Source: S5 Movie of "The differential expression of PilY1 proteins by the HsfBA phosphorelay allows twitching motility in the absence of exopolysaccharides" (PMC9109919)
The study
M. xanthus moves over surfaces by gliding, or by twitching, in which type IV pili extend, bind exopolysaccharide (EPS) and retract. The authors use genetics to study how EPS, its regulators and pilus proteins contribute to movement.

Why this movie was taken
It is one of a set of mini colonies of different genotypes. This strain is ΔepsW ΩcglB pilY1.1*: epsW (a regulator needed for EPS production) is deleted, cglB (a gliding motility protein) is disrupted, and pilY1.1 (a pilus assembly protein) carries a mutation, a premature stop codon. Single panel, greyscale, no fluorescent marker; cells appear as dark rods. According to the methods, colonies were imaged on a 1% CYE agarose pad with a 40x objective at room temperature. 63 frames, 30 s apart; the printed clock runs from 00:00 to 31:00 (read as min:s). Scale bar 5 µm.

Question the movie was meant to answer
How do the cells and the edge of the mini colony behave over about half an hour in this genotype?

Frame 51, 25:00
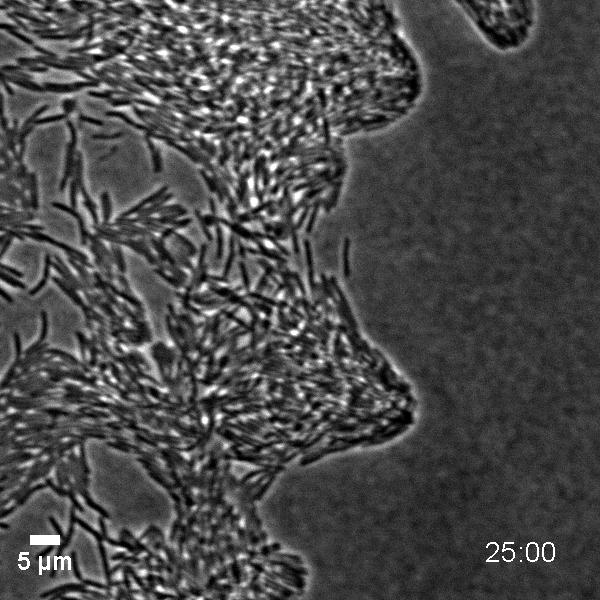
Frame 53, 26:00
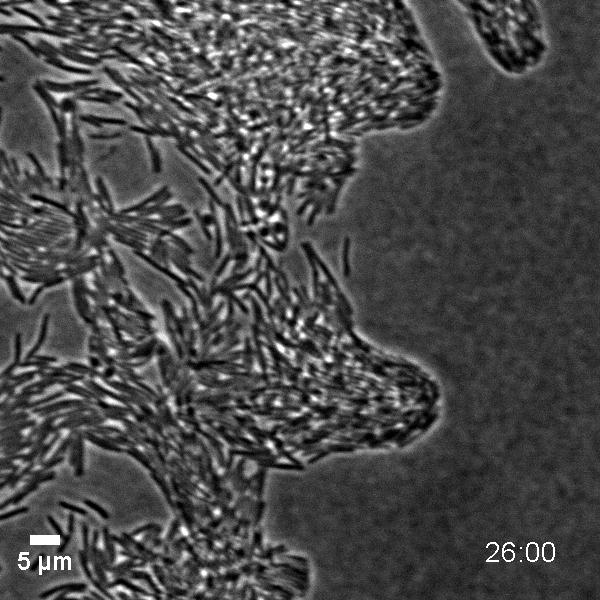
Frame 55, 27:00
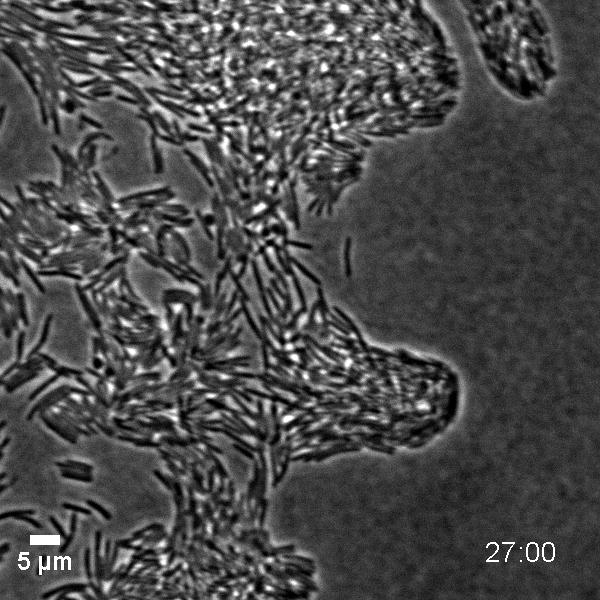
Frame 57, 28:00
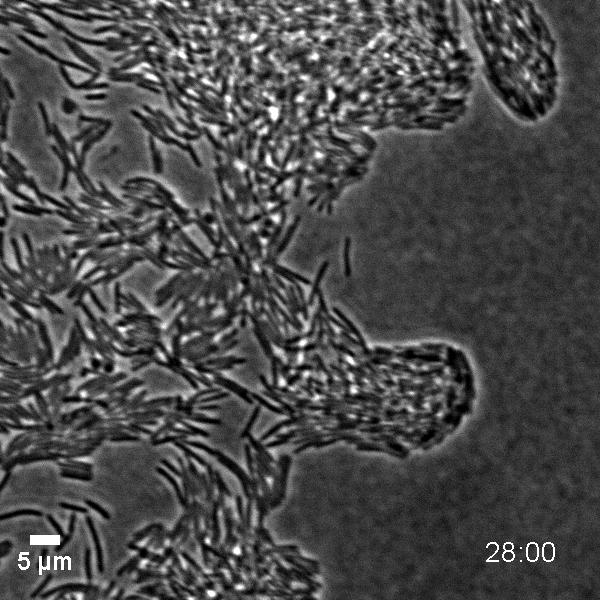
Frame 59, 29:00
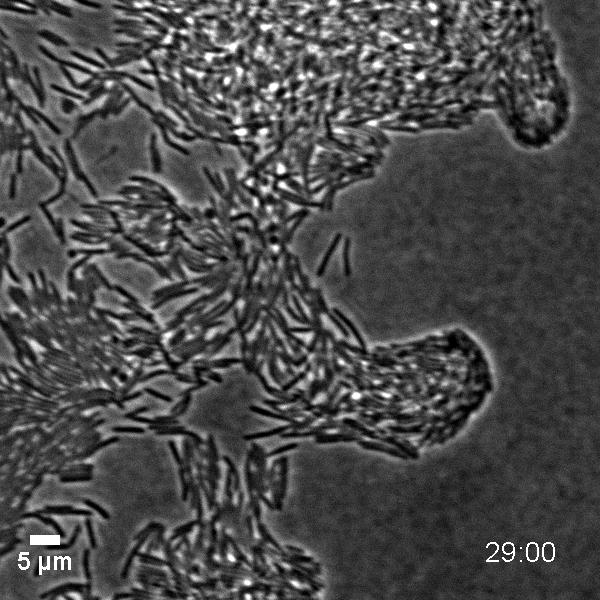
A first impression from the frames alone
Cells repeatedly focus their poles on one point, forming stars and bow-ties. At 25:00-27:00 a raft and a fan meet at one small node, like a bow-tie. The node drifts only a few micrometres in two minutes while the rods around it change. A looser star of cells appears near 03:30-04:00, and an aster forms by 30:00. The notes describe the last aster but not the recurrence or the persistent pocket node. Rods sliding along each other normally favour side-by-side alignment, so repeated pole-focused patterns need explaining. Inference: pole-borne pili may tangle or pull on a shared piece of material, giving a tug-of-war centre. Diverging flows could also leave the pattern passively.

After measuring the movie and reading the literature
Star-shaped bacterial groups: real, cause untested
In one movie, rod-shaped bacteria briefly line up like spokes around a point on three occasions seen by eye, but ring-like arrangements score about as often, so nothing measured here requires a force that pulls the cell ends together.

Three tests that the pole-pulling idea needs could not be run: which pole leads, whether pili are at the node, and whether cells flow in (30 s frames are too far apart). What follows concerns pattern, not cause.

Myxococcus rods normally pack side by side. In this movie, 3 star-like events are visible: a loose star at frames 7-8, a bow-tie at frames 51-55 and an aster at frame 61. A radial score, 1.00 for a perfect synthetic aster, reaches 0.52 at frame 52 and 0.53 at frame 61. The bow-tie lasts about 2-2.5 minutes and the aster 1-1.5. The bow-tie is near-complete in only 2 of 6 frames.

The node's fixed position has a simple contributor. In frames 51-54 its right-hand fan moves no more than 1 px, and it was there before the node formed; the left raft is unrecognisable between frames, and the stage is steady. Against a full account by the fan, frame 56 still scores 0.51 after the fan match has dropped to the null level.

If poles were focused, stars should outnumber rings of tangential cells. Over 63 frames there are 58 star and 69 ring detections at the middle threshold and 13 against 20 at the larger radius; at the strictest small-radius threshold stars lead 13 to 9. Both exceed phase-randomised fields about 2.5-fold (19 vs 7.7, 25 vs 10.0). Raft tips score as rings, so this comparison is not clean, and in S1, S4 and S6 stars exceed random by more than rings do.

Small radial textures are scored in 5 of 5 other movies, including pilus-minus, where one site recurs in 3 of 3 sampled frames; several detections elsewhere are speckle or chance triads. By eye, 0 of 5 sampled movies shows a star as clean as frame 61. The best-formed stars are commonest in this movie among the motile strains, but so are the rings, and this movie has the most readable monolayer (inference). Detections repeat across frames and scale bars differ.

The source passages and Figs 1-2 treat these strains as restored for motility and do not discuss cell orientation; other figures were not opened. The nearest paper opened describes half-integer orientation defects in M. xanthus layers. What is left as new is a description in one movie. I judge it most likely (65%) a transient texture of aligned moving rods; active pole focusing is unsupported, not excluded.

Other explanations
1) Pilus-mediated pole focus (about 20%). For: this strain moves by pili with almost no EPS (source text); poles meet at the node; the group looks more compact in frames 61-63 (by eye); large asters are commonest here. Against: no overall aster excess; radial textures scored in the pilus-minus movie (one repeated site, not clean). Untested: poles, pili, inflow. The few displacement vectors accepted around the nodes averaged 0.1-7.1 px outward, not inward, but with SD up to 20.7 px and mostly on background, so they carry no weight. 2) Debris or slime trapping poles (about 8%): no distinct object seen at the node; the dark body tracked lies about 17 um away. 3) Eye or detector bias, chance triads and speckle (about 7% as the whole account; certainly part of the counts): does not explain frames 52 and 61. Drift excluded at the node (dark body <=1 px, 7 of 7 frames); repeated frames excluded (no near-zero frame difference).

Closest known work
Nearest opened: PMC11754464 (passages): thin M. xanthus layers as an active nematic with +1/2 and -1/2 defects, cell influx at +1/2, and local polar order. Same: orientation singularities in M. xanthus layers. Differs: half-integer defects, not asters; no EPS-poor gliding-deficient strain in the passages read. Left as new: only the description of brief star-like textures in one movie of such a strain. PMC11135144 (opened): half-integer defects in multilayer swarming bacteria. PMC3016331 (opened): EPS-minus M. xanthus moves by pili on polystyrene in methylcellulose, groups uncoordinated, no aggregates; no stars in the passages read. PMC9108774 (opened): pilus motility mutants; no radial clusters in the passages read. PMC4731782 and PMC4928896: search abstracts only, not opened.

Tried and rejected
Template flow on the nodes: 19-30% of windows beat the unrelated-frame null, mostly background; inflow or outflow not testable. First detector run returned no output, rewritten. Rod lengths failed to segment in the other movies; scale bars differ (30 px per 5 um in main and S4; 45 px in S1, S3, S6; none found in S2), so annuli match in pixels, not um. Static-cell template was good at frames 52-53 (<=1 px) but lost at 54-55 (r 0.35), so the dark body was used. Not done: half-integer defect map, event-level (independent) counts, exclusion of multilayers and raft tips, sub-30 s sampling.

